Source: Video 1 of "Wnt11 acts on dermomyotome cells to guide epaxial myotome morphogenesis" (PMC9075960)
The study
The authors use medaka fish embryos to study the epaxial (dorsal) myotome, the muscle precursor tissue lying on either side of the neural tube. They compare wild type with Double anal fin (Da), a mutant with reduced zic1/zic4 expression in the dorsal somites, and ask how cells of the dorsal somites behave.

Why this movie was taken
It is the live recording in the non-mutant background, to be compared with the same recording in Da. The embryo is Tg(zic1:GFP): GFP under zic1 regulatory sequences marks dorsal somite cells; zic1 is also expressed in neural tissue. Single panel, greyscale, GFP shown bright. Dorsal view, anterior to the left, so left and right somites lie along the upper and lower sides of the frame with the neural tube between them; the 15th somite is near the centre. Filming starts around the 24-somite stage (2.4 days after fertilization). Confocal z-stacks every 10 min; printed clock in minutes, 0 to 640. Scale bar 50 µm.

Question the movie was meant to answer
What do the zic1-positive cells of the dorsal somites do during this period, in shape and position, when, and where?

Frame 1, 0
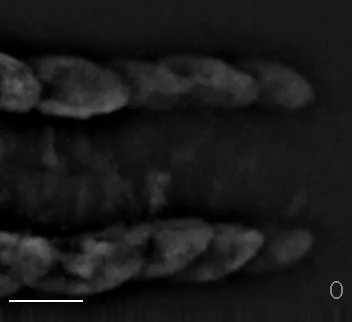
The zic1-positive dorsal somite cells still lie in two separate rows flanking the neural tube, roughly 80-90 µm apart, and none reaches over it. Somites bud from the presomitic mesoderm from head to tail, so this one view is also an age series: the anterior somites are large and mostly brighter in zic1:GFP, while the most posterior are smaller and dimmer. They may have had less time to accumulate reporter, but they may also lie partly below the imaged depth, so brightness alone is a weak guide to age.

Each somite is a compact block with a smooth outline, separated from its neighbours by oblique boundaries. The medial edges facing the neural tube look smooth, without clear protrusions, and one anterior somite has a bright medial rim, perhaps closely packed or strongly expressing cells. Between the rows, the neural tube carries only weak signal, including a few cells elongated across the axis, as expected for neuroepithelium; these should not be mistaken for somite cells.

In fish, the somite gives rise mainly to myotome, with an outer dermomyotome-like layer supplying further muscle precursors (reviewed for zebrafish in PMC6632013). Zic1 and Zic4 are transcription factors that give dorsal somite cells their identity, and Da reduces their expression there. This recording sets the non-mutant baseline: whether these cells stay put, divide, change shape or move toward the midline, and whether older anterior somites do so first.

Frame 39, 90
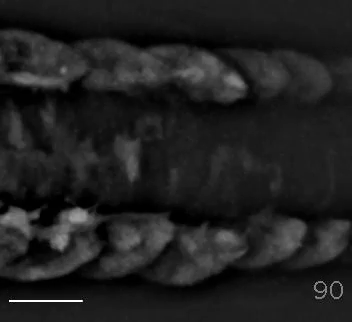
The oldest zic1-positive somites lose their smooth medial border first, and some of their dorsal cells become protrusive almost as soon as filming starts. In the anterior somites of one row, cells at the edge facing the neural tube stand out as bright, irregular clusters by 10 min and already carry short points at 20-30 min; by 90 min these are thin, pointed extensions. Spikes this fine suggest actin-based filopodia, and cohesion with neighbouring cells may be weakening, though the black rims around bright cells are darker than the space outside the embryo and so are partly an imaging effect rather than real gaps. The clusters persist for over an hour, so rounding for division alone is an unlikely explanation.

The opposite row may not lag as much as it seems. Its anterior somite mostly shows a smooth, bright medial rim with only small points by 90 min, but at 40 min, when the anterior end is imaged at a different level, that rim carries two blunt lobes and a point.

A mid-trunk somite starts to follow: its posterior medial corner sends out a small spike at 70 min, about 10 µm long at 80. The posterior somites remain smooth, which fits the proposed head-to-tail order.

The rows remain about as far apart as before. This is exploratory activity rather than clear migration.

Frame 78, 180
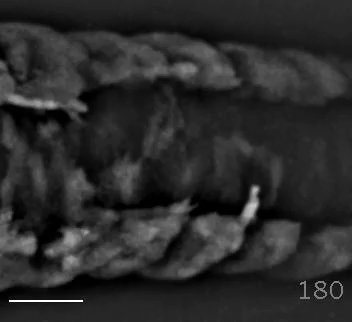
Dorsal somite cells now send large protrusions over the edge of the neural tube, and this activity has reached mid-trunk somites. A cell at the posterior medial corner of one of them shows a thin spike at 100 min that is weak or missing at 110-120 and back at 130. The whole somite is also seen in a different cross-section at 110-120, so this coming and going is probably a change of imaged level, not retraction. The real trend is growth: by 160-180 the cell reaches nearly 30 µm beyond the somite on a narrow stalk, with a bright distal part several micrometres wide. That is too broad for a filopodium, so much of the cell body has probably moved out along its protrusion.

Anterior clusters stay ragged. Two slender extensions at 160 min are not visible at 180, but there too the imaged level has changed, so I cannot say they were withdrawn.

The opposite row is active as well. Its oldest rim bears several fine points at 100-140 min, and one of its mid-trunk somites draws its posterior medial corner into a point at 110-120. The most posterior somites remain largely smooth.

Somite bodies show no sustained advance toward the midline, so individual cells are reaching out while the tissue stays in place.

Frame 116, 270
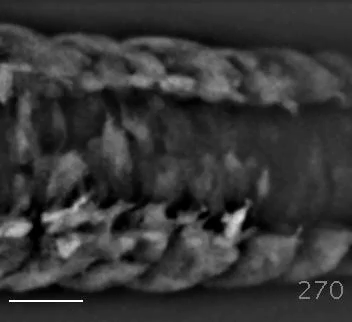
The dorsal somite cells are now behaving as individuals, alternating between compact and branched shapes. The bright mid-trunk cell shortens toward the somite edge from 190 to 220 min, and by 220-240 it is a compact body lying outside the somite with several fine processes pointing in different directions. It is a smooth ball about 12 µm wide at 250, and by 260-270 it is elongated again with branches much like those it had at 240. A ball seen at one time point only, with no daughters and the same processes before and after, is weak evidence for mitosis; brief retraction or a change of imaged level is at least as likely. An anterior cell with forked processes at 210 is likewise compact at 220.

Along this row's medial edge, spiky, elongated cells now stand apart from one another, consistent with loosened cohesion, although the black rims around bright cells exaggerate the gaps. The next, more posterior somite grows a fine spike from its posterior medial corner between 240 and 270 min.

The opposite row also becomes ragged: a mid-trunk somite corner is spiky by 200-220 and the somite behind it points outward by 260-270. Both rows thus support a head-to-tail progression. The midline remains uncrossed.

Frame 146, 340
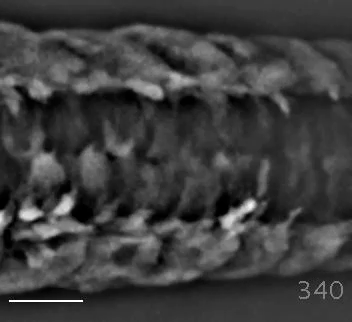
Division may now accompany protrusive activity in the dorsal somite cells, though only one case is convincing. Deep in the oldest somite, a cell that is irregular at 270 is round and bright at 290 and becomes a side-by-side pair at 300 min, the sequence expected of mitosis.

The brightest medial cell there is less clear. It is already constricted into two lobes at 260; these are joined by a narrowing strand at 300-320 and stand apart by 330-340. A lingering cytokinetic bridge could look like this, but neither lobe rounds up first and the join lasts about an hour, so two touching neighbours sliding apart are at least as likely. In the lagging row, two compact bodies face each other across a narrow gap at 280, but they are not separable at the neighbouring time points.

The bright mid-trunk cell leans posteriorly and is drawn into a distal ball on a thin, arched neck by 320-330, probably squeezing its body outward, and gains little length.

The next somite's posterior spike, which persists for the whole interval and broadens at its base, looks like a sustained extension rather than a brief probe. In the lagging row, a somite at similar axial level lengthens its own spike to about 15 µm, so activation is bilateral. Neither row has advanced over the neural tube.

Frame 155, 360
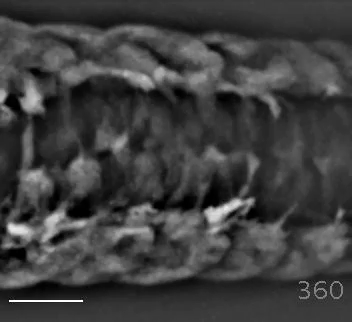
The dorsal somite cells keep exploring, and the protrusive wave gains another somite. In the oldest somites, the two compact bodies that had separated soon lose that compact shape: one sprouts small points at 350 and is elongated and forked by 360, the other flattens along the edge. Cells rebuilding adhesions and actin protrusions after mitosis would do this, but so would two neighbours that were never sisters. The mid-trunk cell that looked pinched in two at 340 is a continuous elongated body at 350 and has ragged, split leading points at 360. Squeezing outward or reshaping now seems likelier than division.

Posteriorly, the next somite, smooth at 340, grows a short spike by 360, extending the head-to-tail wave, while its anterior neighbour keeps its spike. The lagging row is also active: an anterior edge cell becomes large and spiky.

The large, dimmer cells over the neural tube, one with a straight process reaching toward the opposite row, are probably neural or neural crest cells, so that process is not evidence of somite cells crossing. Somite bodies still flank the tube.

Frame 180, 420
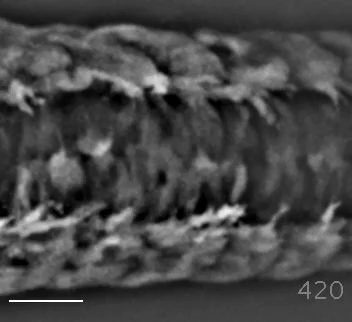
The dorsal somite cells keep reshaping, and the protrusive wave moves further tailward without carrying either row over the neural tube. In the older somites of the more active row, irregular medial cells become slender and slanted, most pointing tailward and toward the midline by 400-420 min. They may be aligning along the somite edge, perhaps guided by neighbours or matrix.

At the mid-trunk edge, the bright elongated cell of 360-370 min gives way to two bright bodies: a compact one about 8 µm wide and a hooked one beside it at 390-400. They lie end to end as a ragged chain by 410-420. The cell may have divided, or a neighbour may have emerged next to it; no rounding came first. Neither body has migrated away from the edge. Behind them, one somite keeps its spike, while the next extends its own from about 10 to 18 µm and thickens it, now a sustained extension.

In the lagging row, an established protrusion becomes separate prongs from about 380 min, and a somite further back forms a pointed corner by 390. Fine points on an older rim are prominent at 380-400 but reduced by 420, consistent with probing and retraction. A mid-trunk edge cell there becomes compact and bright, possibly rounding for division, though I see no daughters.

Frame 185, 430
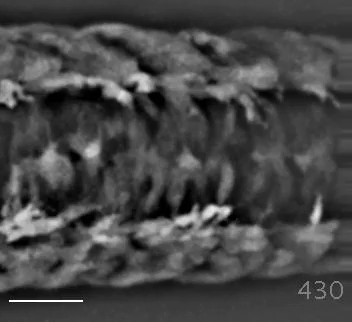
The dorsal somite cells keep probing in this single 10-min step, mainly by swinging and reshaping protrusions they already have. The whole embryo slides headward by about 9 µm, so I judge shapes relative to neighbouring cells. In the more active row, the spike behind the mid-trunk somite, present for about three hours, dims to a faint trace but keeps nearly its full length. It has therefore more likely slipped out of the imaged level or thinned than been withdrawn. The next somite's spike keeps its length of about 18 µm but swings from a tailward slant to point almost straight at the midline, so it pivots without advancing. The slender cells of the oldest somite bunch into a ragged cluster, so their alignment at 420 was at least partly transient.

In the lagging row, the pronged protrusion persists. A thin strand appears just behind the most posterior pointed corner; at the limit of the view it could be drawn out from that corner or belong to the next somite. The compact edge cell becomes notched without visible daughters, which weakens the suggestion of division. The dim, tapering cells between the rows remain probably neural or neural crest, and neither row has crossed.

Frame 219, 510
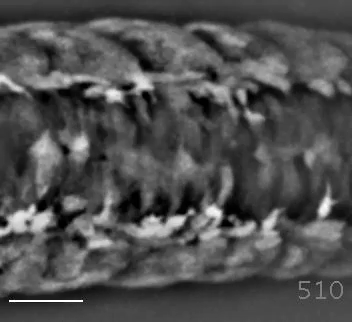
The dorsal somite cells are now turning some protrusions into outward-lying cell bodies, while others are still being rebuilt. In the lagging row, the pronged protrusion draws out into one finger by 450 min, its tip brightest at 460. By 470 its place is taken by a bright cup about 10 µm wide, lying more than 20 µm beyond the somite edge with no visible link. By 500-510 a thin strand again joins this body to a small lump nearer the somite, so it is probably a cell whose mass has moved into its protrusion while its rear stays anchored, not a freed cell or a shed fragment.

In the more active row, the spike behind the mid-trunk somite, faint until 450, is distinct again and longer than 20 µm by 470-480, then becomes shorter and thicker. The most posterior spike shortens by 450, lengthens by 490, and at 510 is a broad body on a narrow base with a fine tip, suggesting cytoplasm or the cell body has moved into it.

Older somites there loosen further: a slender cell shortens into an oval, and a neighbouring process points medially. Both rows still flank the tube.

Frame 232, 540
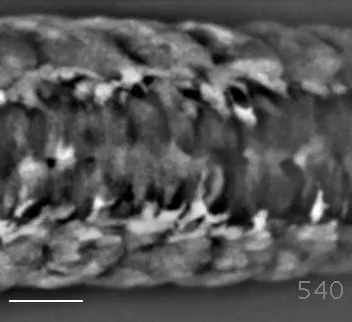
The dorsal somite cells keep reaching out, and the outlying cell in the lagging row stays tethered. Thin strands run from its bright body back to the somite at 520 and remain visible at 530-540, while the body itself grows larger and sits a few micrometres closer to its row than the cup did at 470. Its rear is evidently still anchored, so the forward shift of its cytoplasm has not become free migration.

In the more active row, the bright mid-trunk cell spreads into a broad triangle with several processes by 540. One fine process points roughly 20-25 µm toward the midline, though a dim neural cell beside it makes its tip uncertain. The next somite's protrusion becomes short and blunt, while the most posterior one keeps its spindle-shaped body but loses a side branch. Neighbouring cells are therefore not extending in unison.

In the lagging row's oldest somites, a dim, tapering process lengthens over the neural tube by 530 and is much shorter by 540. It may be somitic or neural crest. The somite rows still have not crossed the midline.

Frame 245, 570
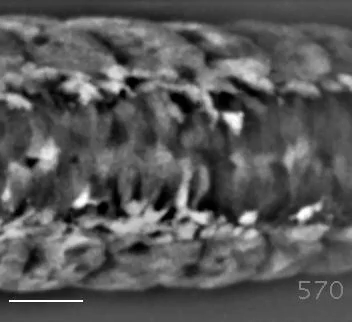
The dorsal somite cells now seem to be shifting more of their mass into the space beyond the somites, and several cell bodies no longer show a link to their row. In the lagging row, the outlying cell loses its visible strands by 560 min, becomes triangular with a medial point, and sits about 5 µm nearer the midline by 570. The tether I described at 540 has probably released or thinned below detection, although it could lie out of focus. In the more active row, an older cell likewise loses its stalk by 550, while keeping a fine tailward process.

The bright mid-trunk cell's thin midline process thickens into a straight column, suggesting cytoplasm is filling it; the adjacent dim neural cell still obscures its tip. The most posterior spindle cell pivots from medial to tailward and forks, so direction remains unsettled. This resembles partial delamination by individual cells, with the somite bodies staying put and neither row bridging the midline.

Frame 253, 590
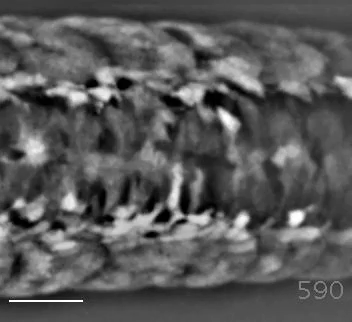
The dorsal somite cells lying outside their rows are rounding, re-elongating and retracting independently rather than continuing toward the midline. In the more active row, the forked posterior spindle cell becomes a smooth ball about 11 µm wide by 590 min, keeping one thin process. This could be entry into mitosis, but I see no daughters and a pause between protrusions is equally possible. An older outlying cell there loses its tailward process and becomes a compact triangle pointing medially. Fine oblique spikes appear on the most posterior somite edge, so probing is still recruiting cells.

In the lagging row, a long slender process is pulled in by 580, leaving a compact bright body at the edge. The outlying cell beside it changes from triangle to teardrop, tapering back toward its somite. It gains little or no ground, so the medial advance at 570 was not sustained.

The mid-trunk column remains about 30 µm long, evidently a stable extension, but its tip stays near the midline without clearly crossing.

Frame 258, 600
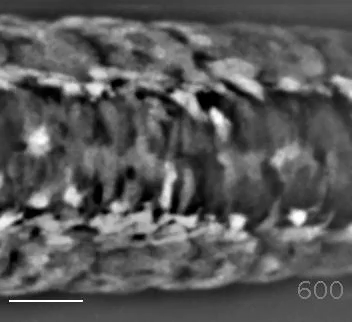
The dorsal somite cells are still recruiting new explorers at the younger, tailward end of the more active row. Two fine spikes on the posterior somites lengthen within 10 min. The larger becomes a broad-based triangle reaching roughly 20 µm toward the midline, fast enough to suggest actin-driven extension. The ball-shaped cell between them stays round with no daughters, leaving mitosis or a pause in protrusion both possible.

In the oldest somites of that row, an edge cell becomes a compact dome, consistent with loosening from its neighbours, though the dark gap behind it may be partly the dark rim that surrounds every bright cell here. The mid-trunk column keeps its length, but its base separates visibly from the branched cells beneath, so it may be detaching or its link may have left focus.

In the lagging row, the cell that had pulled in its process draws out again. Mid-trunk cells slide headward by about 4-6 µm while the anterior end shifts sideways by about 5 µm, the tube together with both rows, so this is tissue movement rather than cell migration. Neither row clearly crosses the midline.

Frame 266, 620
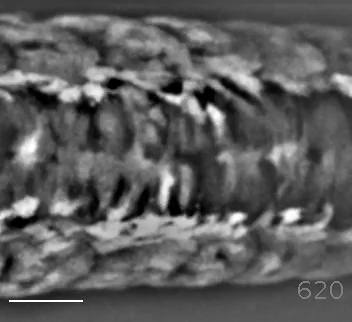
The dorsal somite cells keep exchanging one shape for another, and some processes that formed rapidly are pulled back just as fast. In the more active row, the broad posterior triangle shortens by about a third by 620 min, so its fast extension was not sustained. The spike behind it instead thickens and curves medially. The round cell between them becomes angular without visible daughters, making a pause in protrusion likelier than division.

In the older somites, an outlying cell loses its medial point, sends a short process tailward at 610 and flattens along the somite edge by 620. Its posterior neighbour extends a slanted process toward the midline. The mid-trunk column stays, while the edge cells below it lose many points and form a more continuous band.

Between the rows, a bright round cell becomes a spindle reaching toward the lagging row. It is the same cell that has sat over the neural tube since about 340 min, first as a dim forked cell, so it did not come from either row during that time. It is probably neural or neural crest, and its reach does not show somite cells crossing.

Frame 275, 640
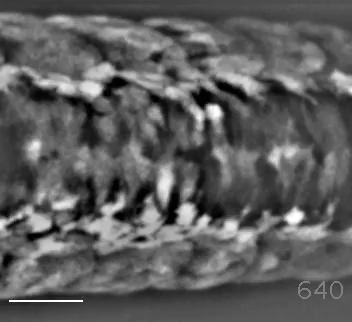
The dorsal somite cells end the recording still cycling between rounding and probing, mostly outside smooth somite outlines but not across the midline. In the more active row, the continuous mid-trunk band breaks up again: separate lobed cells bulge medially by 630-640 min, one after sending out a short point, consistent with renewed loosening. The column beyond them persists, thicker and tapered at its base, still with no visible link to the edge. In the oldest somites, a bright edge cell is replaced at 630 by two adjoining round bodies, each about 10 µm wide, which flatten by 640. Division is plausible, though two neighbours rounding together would look alike.

In the lagging row, the outlying cell contracts from an elongated body into a ball, leaving a dim tail toward the midline. The ball lies about 5 µm nearer its own row than the cell did at 570, so the cell has made no net advance. Beside it a neighbour draws out a parallel slender process by 630-640, while an older cell's stubby probe appears and disappears within 20 min. The bright spindle over the neural tube shrinks and loses its process, possibly by leaving focus.

Over the whole recording, protrusive activity spreads broadly head to tail and a few cell bodies shift outward, while the somites stay beside the neural tube.

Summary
The zic1-positive dorsal somite cells change from smooth-edged blocks into loosely attached, exploratory cells beside the neural tube. At 0 min the medial borders are mostly smooth. By 20-30 min the oldest somites of one row carry short points, by 70-80 min a mid-trunk cell has a spike, and by 180 min that cell reaches nearly 30 µm outward. The other row shows rim points by 100-140 min and mid-trunk corner points at 110-120 and 200-220; younger somites in both rows follow by 260-360 min, broadly in the head-to-tail order of somite formation.

Protrusions extend, fork, pivot and shorten, often within 10-20 min, which suggests actin-driven probing. Some early appearances and disappearances (such as 110-130) instead follow changes in the imaged level. One deep cell rounds and becomes a pair at 290-300, the best case for division. The mid-trunk cell's body lies outside its somite by 220-250, and others follow from about 470. One outlying body in the lagging row is linked to its row by a thin strand at 500-550 and unlinked by 560, consistent with partial delamination, but at 640 it is no nearer the midline than at 470. The rows stay roughly 75-100 µm apart throughout. Dermomyotome-like precursors are a probable source: the external cell layer is the fish counterpart of the dermomyotome (PMC6632013), and in chick, cells of the dorsomedial lip delaminate and move over the neural tube (PMC3966816). The reporter alone cannot establish this.

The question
The movie answers it partly. Dorsal-edge zic1-positive cells lose their smooth arrangement, extend large dynamic protrusions toward and over the neural tube's edge, and in some cases move outward as individuals. Activity begins in anterior somites within the first half hour and spreads tailward: compare 0 with 30 (anterior points), 180 (long mid-trunk cell), 340 (bilateral spikes), 430 (posterior spike) and 590-640 (outlying round and elongated bodies). The main somite masses do not close over the tube by 640 min.

It does not clearly show whether outlying cells fully detach, how often they divide, or what they become. Neural GFP obscures cells near the midline. In the matching Da recording, the somite edges stay mostly smooth over the same period, with only a few blunt lobes or short processes late on. That fits a need for zic1/zic4, but it is one embryo of each and the axial level and imaged depth may differ.

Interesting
1. Protrusive and outlying cells are often the brightest (340, 590, 640). They could have more zic1 reporter activity, or simply be compact or nearer the objective. The overall brightening cannot be read as rising expression, because the space outside the embryo brightens about as much. Relative brightness: fairly sure; cause: unsure. Test: measure GFP relative to a ubiquitous fluorescent protein in three dimensions, and stain for zic1 transcript.

2. Protrusive cells round up, then often re-extend, sometimes without visible daughters (250-270, 590-640). Rounding could be mitosis or a pause in motility. Rounding: confident; division: moderately confident in only one or two cases. Test: image a nuclear marker with a membrane marker every 1-2 min, then block mitosis briefly.

3. One row seems to become protrusive earlier than the other (30-180), and neighbouring cells act out of step. The row difference is probably in part optical: at 40, 100, 140 and 180 min the anterior end is seen at another level, and the supposedly late row then shows lobes and fine points. Low confidence in true left-right asymmetry; fairly confident that neighbours are asynchronous. Test: image several embryos with deeper stacks in both orientations, and label cells mosaically to track each one.

